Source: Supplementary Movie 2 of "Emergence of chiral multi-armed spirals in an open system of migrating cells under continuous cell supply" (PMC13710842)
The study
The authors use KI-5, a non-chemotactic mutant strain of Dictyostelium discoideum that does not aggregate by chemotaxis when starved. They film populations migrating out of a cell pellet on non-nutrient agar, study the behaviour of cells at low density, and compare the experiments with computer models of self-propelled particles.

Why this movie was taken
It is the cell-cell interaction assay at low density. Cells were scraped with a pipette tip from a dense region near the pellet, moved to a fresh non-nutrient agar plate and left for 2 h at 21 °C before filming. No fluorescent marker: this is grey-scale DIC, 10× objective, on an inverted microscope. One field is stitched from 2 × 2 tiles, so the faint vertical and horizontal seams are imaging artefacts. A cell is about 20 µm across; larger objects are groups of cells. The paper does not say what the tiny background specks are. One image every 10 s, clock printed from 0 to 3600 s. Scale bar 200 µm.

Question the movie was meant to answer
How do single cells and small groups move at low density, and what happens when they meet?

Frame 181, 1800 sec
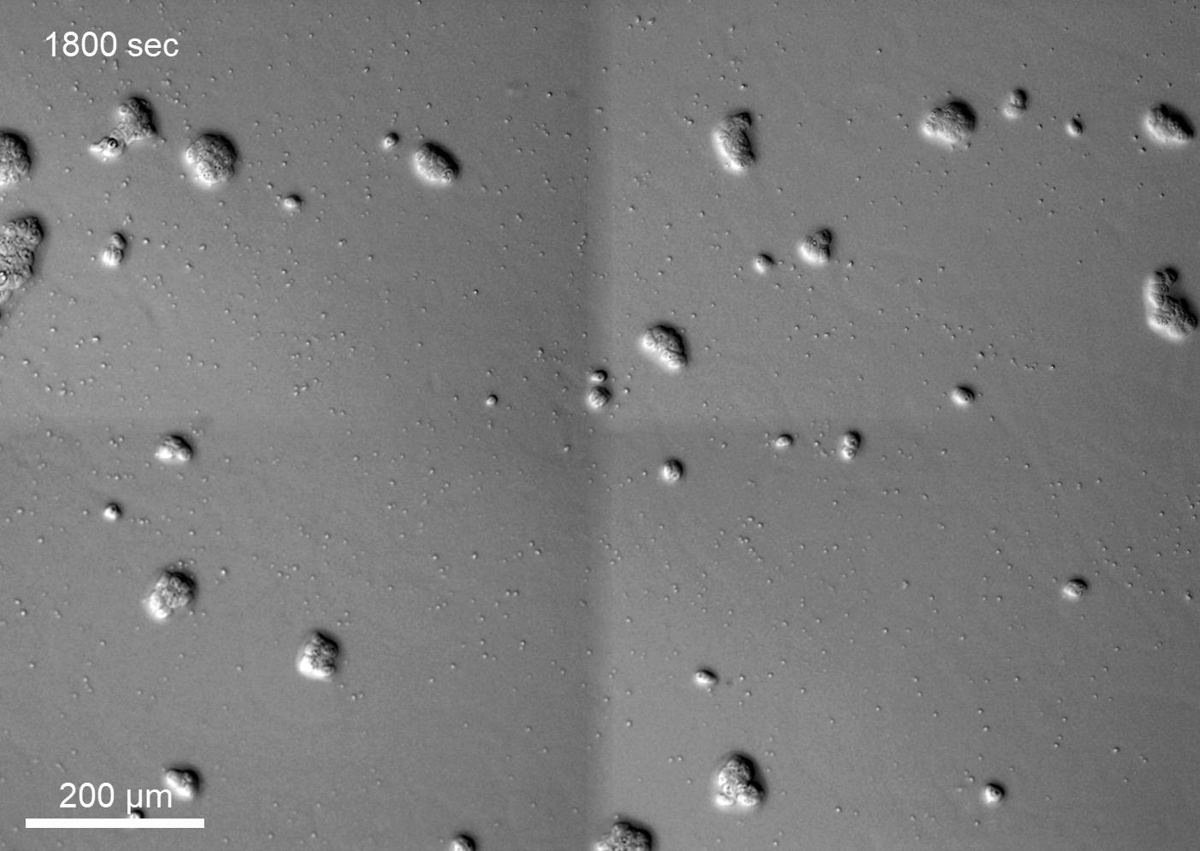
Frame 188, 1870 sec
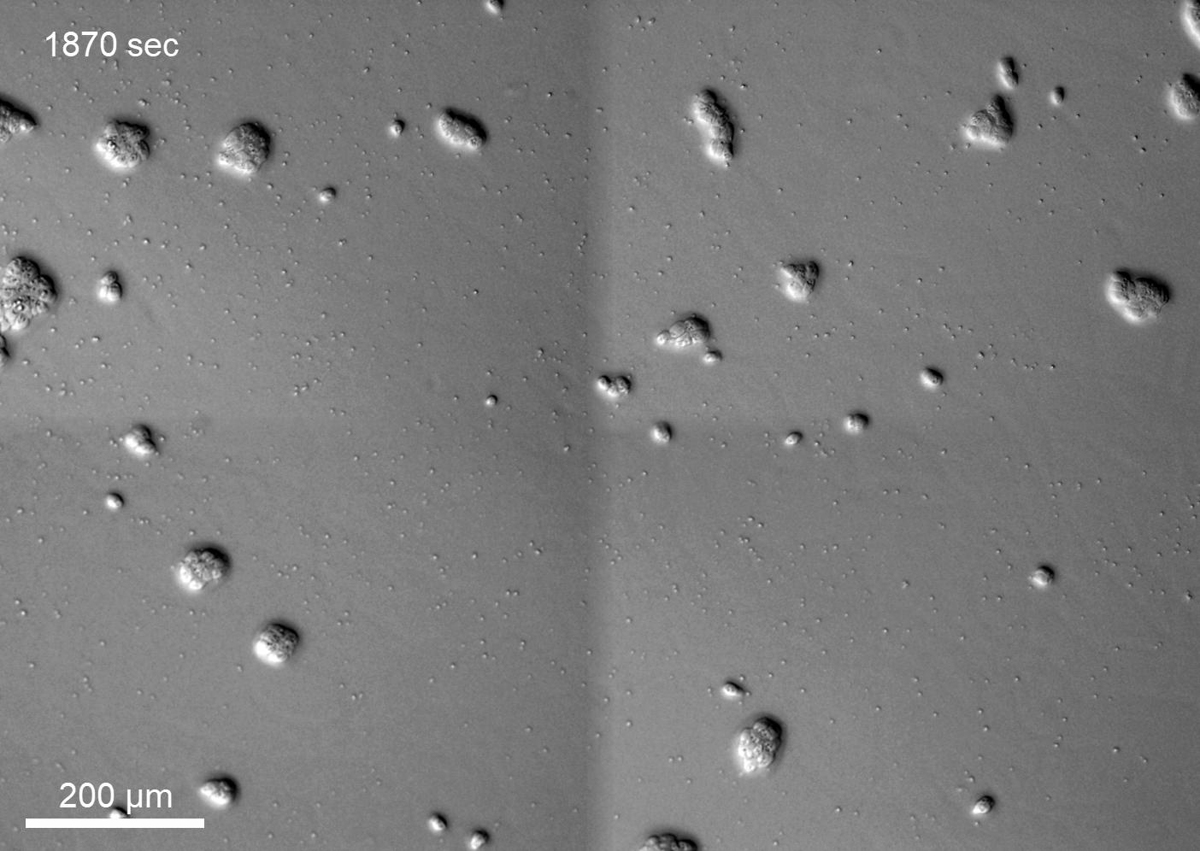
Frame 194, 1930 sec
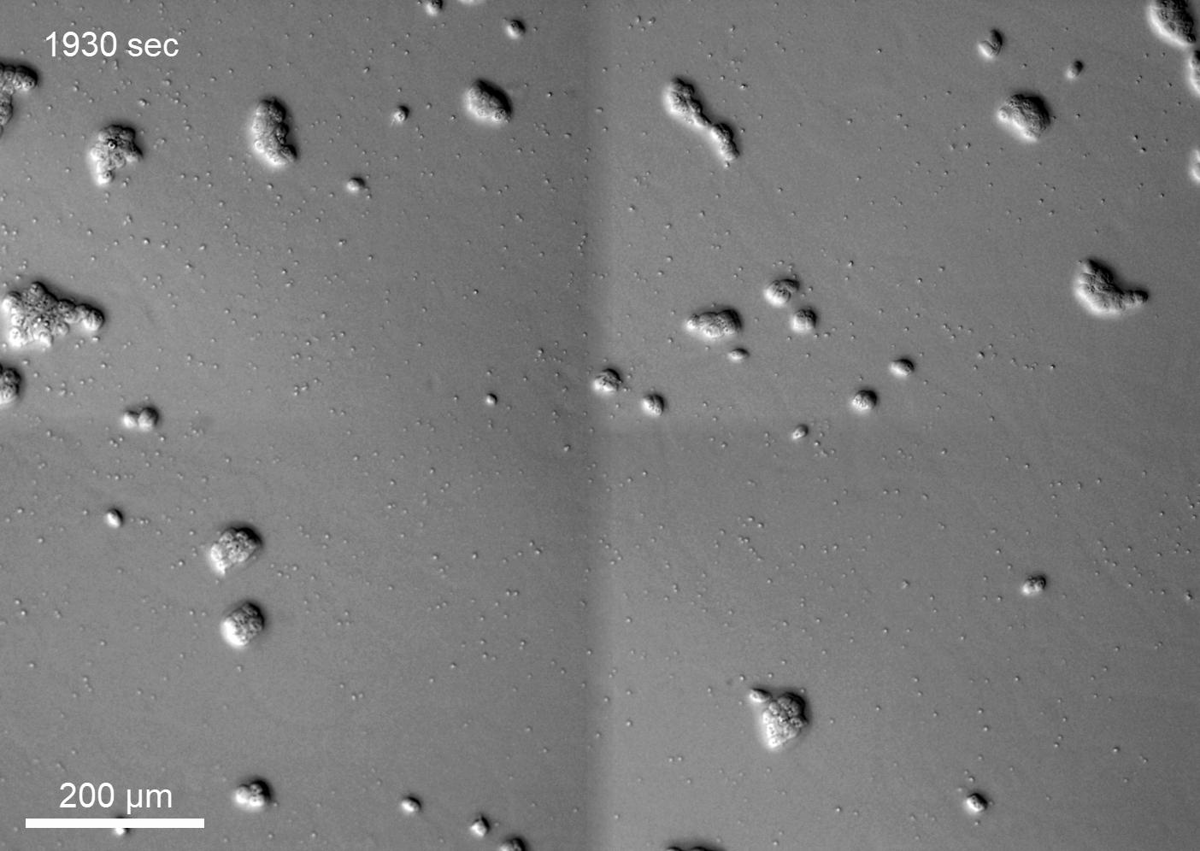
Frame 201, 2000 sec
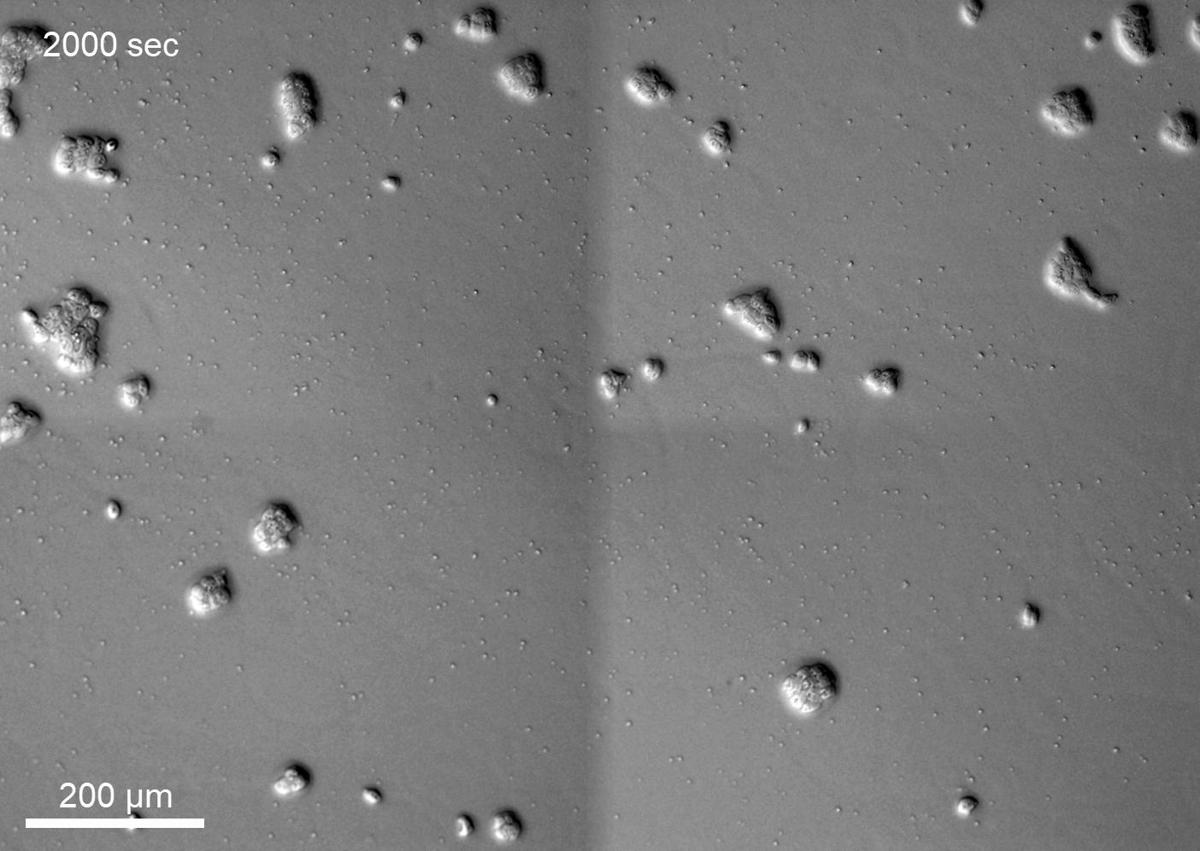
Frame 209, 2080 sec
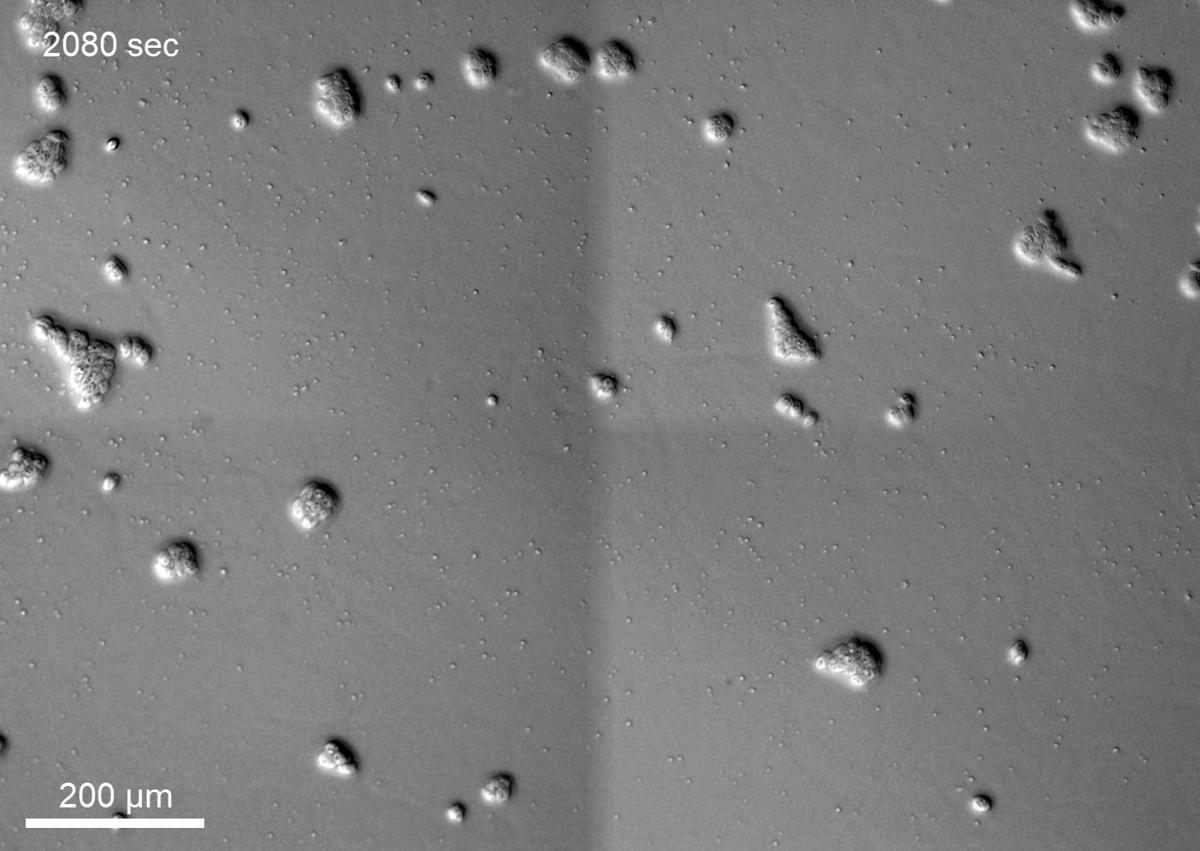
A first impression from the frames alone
One group stays cohesive for about 30 min and follows a smooth clockwise arc of over 1 mm. The notes treat this as several different groups. Read across the contact sheets it appears to be one lineage: toward the upper right at about 1930-2000 s, rightward at 2150 s, down-right at 2360-2590 s, downward at 2670-2880 s, down-left at 3040-3390 s and nearly leftward at 3490-3600 s. My rough estimate is about 1.1 mm of path at about 0.6 µm/s. From 2000 s on, the heading turns roughly 200° in one sense, at about 8° per minute. The arc survived a lone cell being lost (about 1990 s) and gained (about 2420 s), a small unit being overrun (about 2900 s) and a close pass by another group (about 3260-3340 s). A collective heading with slow, same-sign rotation suggests group polarity with a lasting left-right asymmetry rather than random turning. The lower-right group also turned clockwise (about 1850-2360 s), but a group left of centre turned the other way (about 2150-2460 s), so this is not evidence of chirality across the population. It also contrasts with the rapid fission elsewhere: some groups reach a stable travelling state.

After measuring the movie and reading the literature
One amoeba group curving clockwise for half an hour
One group of starved amoebae can be followed for 30 minutes along a clockwise arc about 1.1 mm long, but it turned in bursts, kept swapping cells and lost about a third of itself near the end, and its turning is not clearly more than chance plus the weak clockwise bias the authors already report.

The reader claimed that one group of KI cells travels for half an hour as a cohesive unit along a smooth clockwise arc, and that this implies a lasting left-right asymmetry. First, what could not be settled: the cause of the turning was not tested, and no positive control shows how weak a handedness my memory test could detect.

The lineage is real (one group). Following the largest piece by overlap in every 10 s frame gives one unbroken track from 1800 to 3600 s, supported by eye. It covers about 1.1 mm at 0.62 µm/s, and from 2000 s its heading turns about 200° clockwise at 7.7° per minute. Background specks stay within 0.6 px.

'Cohesive' and 'smooth' need correcting. The group repeatedly gains and sheds cells, and at about 3500 s it loses roughly 38% of its projected area, which the reader missed. This is the fusion and fission the paper describes. Turning is in bursts, nearly straight at 2060-2400, 2680-2850 and 3030-3440 s; 114 of 201° falls near a gain, loss or split. That contacts cause turns is inference; the largest burst had none recorded.

A lasting asymmetry is not required by the evidence. Among 17 persistent large-group tracks in this movie, 12 curve clockwise and 5 anticlockwise. Their turning is correlated for about two minutes, and the first half does not predict the second (r = 0.03 and -0.11; Movie 3 large groups, r = 0.05 in 108 tracks). Sign-symmetric turning drawn from the movie gives a net turn this large in 7-12% of tracks. With this group's own low noise, the chance is 0.2-5% for a track named beforehand and 2-47% for the best of 13; the arc was picked by eye, so the latter is fairer.

Some measurements point the other way. Track-to-track variance exceeds shuffled turns, 12 of 17 tracks keep their sign at 60 s steps, and small objects in Movie 3 show half-to-half correlation (r = 0.23, 43 of 62 same sign). Group-specific curvature is therefore not excluded; I give it 12%.

The paper reports that cells and clusters up to 1670 µm² turn clockwise at 1.6-3.2° per minute, as wild-type cells do more weakly. That could supply 40-85° of the 200° if it holds for larger groups, which is untested. My tracking did not recover their bias.

Verdict: a real, correctly linked trajectory, ordinary for this system; a new instance of reported persistent motion and weak clockwise turning.

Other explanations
(a) Lasting left-right asymmetry specific to this group, about 12%. For: variance ratio 1.7-2.1, low turn noise, same-sign halves in 12 of 17 tracks at 60 s steps, half-to-half correlation in Movie 3 small objects. Against: no half-to-half correlation in larger groups (n = 13, 17, 46 and 108), near-straight stretches of 340 and 410 s, constant change of members. Not excluded.
(b) Population clockwise chirality as the main cause, about 15%. For: the paper reports -1.60 to -3.23°/min for single cells and clusters up to 1670 µm²; large groups here average -2 to -3°/min. Against: that gives only about 40-85° of the 200° in 26 min; my mean is not distinguishable from zero (-2.9, naive SE 1.7), and Movie 3 large groups split 54 to 54. My tracking did not recover the paper's bias in small objects (positive means of about 2 to 4°/min in several sets), so it is underpowered for weak bias.
(c) Steering by contacts as the main cause, about 3%. For: 114 of 201° falls in 475 of 1550 s around events. Against: the largest burst (-72° in 2460-2680 s) had no recorded contact; event windows were chosen after seeing the track.
(d) Artefact (drift, swapped identity), under 1%: drift 0.6 px or less, continuous overlap.

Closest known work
Nearest: PMC13710842 (source; opened, read in parts): same strain and movie, clockwise bias of cells and small clusters, fusion and fission. Left as new: only the description of one larger-group lineage and its turning statistics.
PMC5736583 (opened at passages): wild-type Dictyostelium migrate clockwise at about 0.8°/min, about 250 µm mean radius; single cells, not groups.
PMC7213982 (opened at passages): KI cells form polar bands with high orientational persistence through contact following; persistent group motion, no handedness in the passages read.
PMC2358978 (opened at passages): single wild-type cells, persistence about 9 min, heading does a random walk, occasional circling; gives the null for slow heading drift.
PMC3725511 (not opened, listing only): soliton-like mass movement of non-chemotactic mutants.

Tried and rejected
Stage drift (rejected). Identity swap at the close pass of 2240-2290 s (rejected). Clockwise bias of large groups in Movie 2 (mean mostly negative, not significant) and in Movie 3 by size (no consistent bias; intervals of several °/min). Within-group turning memory: absent beyond about 2 min in Movie 2 large groups and beyond about 6 min in Movie 3 large groups, but present half-to-half in Movie 3 small objects. A first null from all large tracks had turn SD 45-48° because near-stationary tracks inflated it; replaced by filtered tracks. Literature searches for curved or handed cluster motion found nothing closer. Not run: positive control with synthetic persistent turners; eye check of the long arcs in Movie 3.

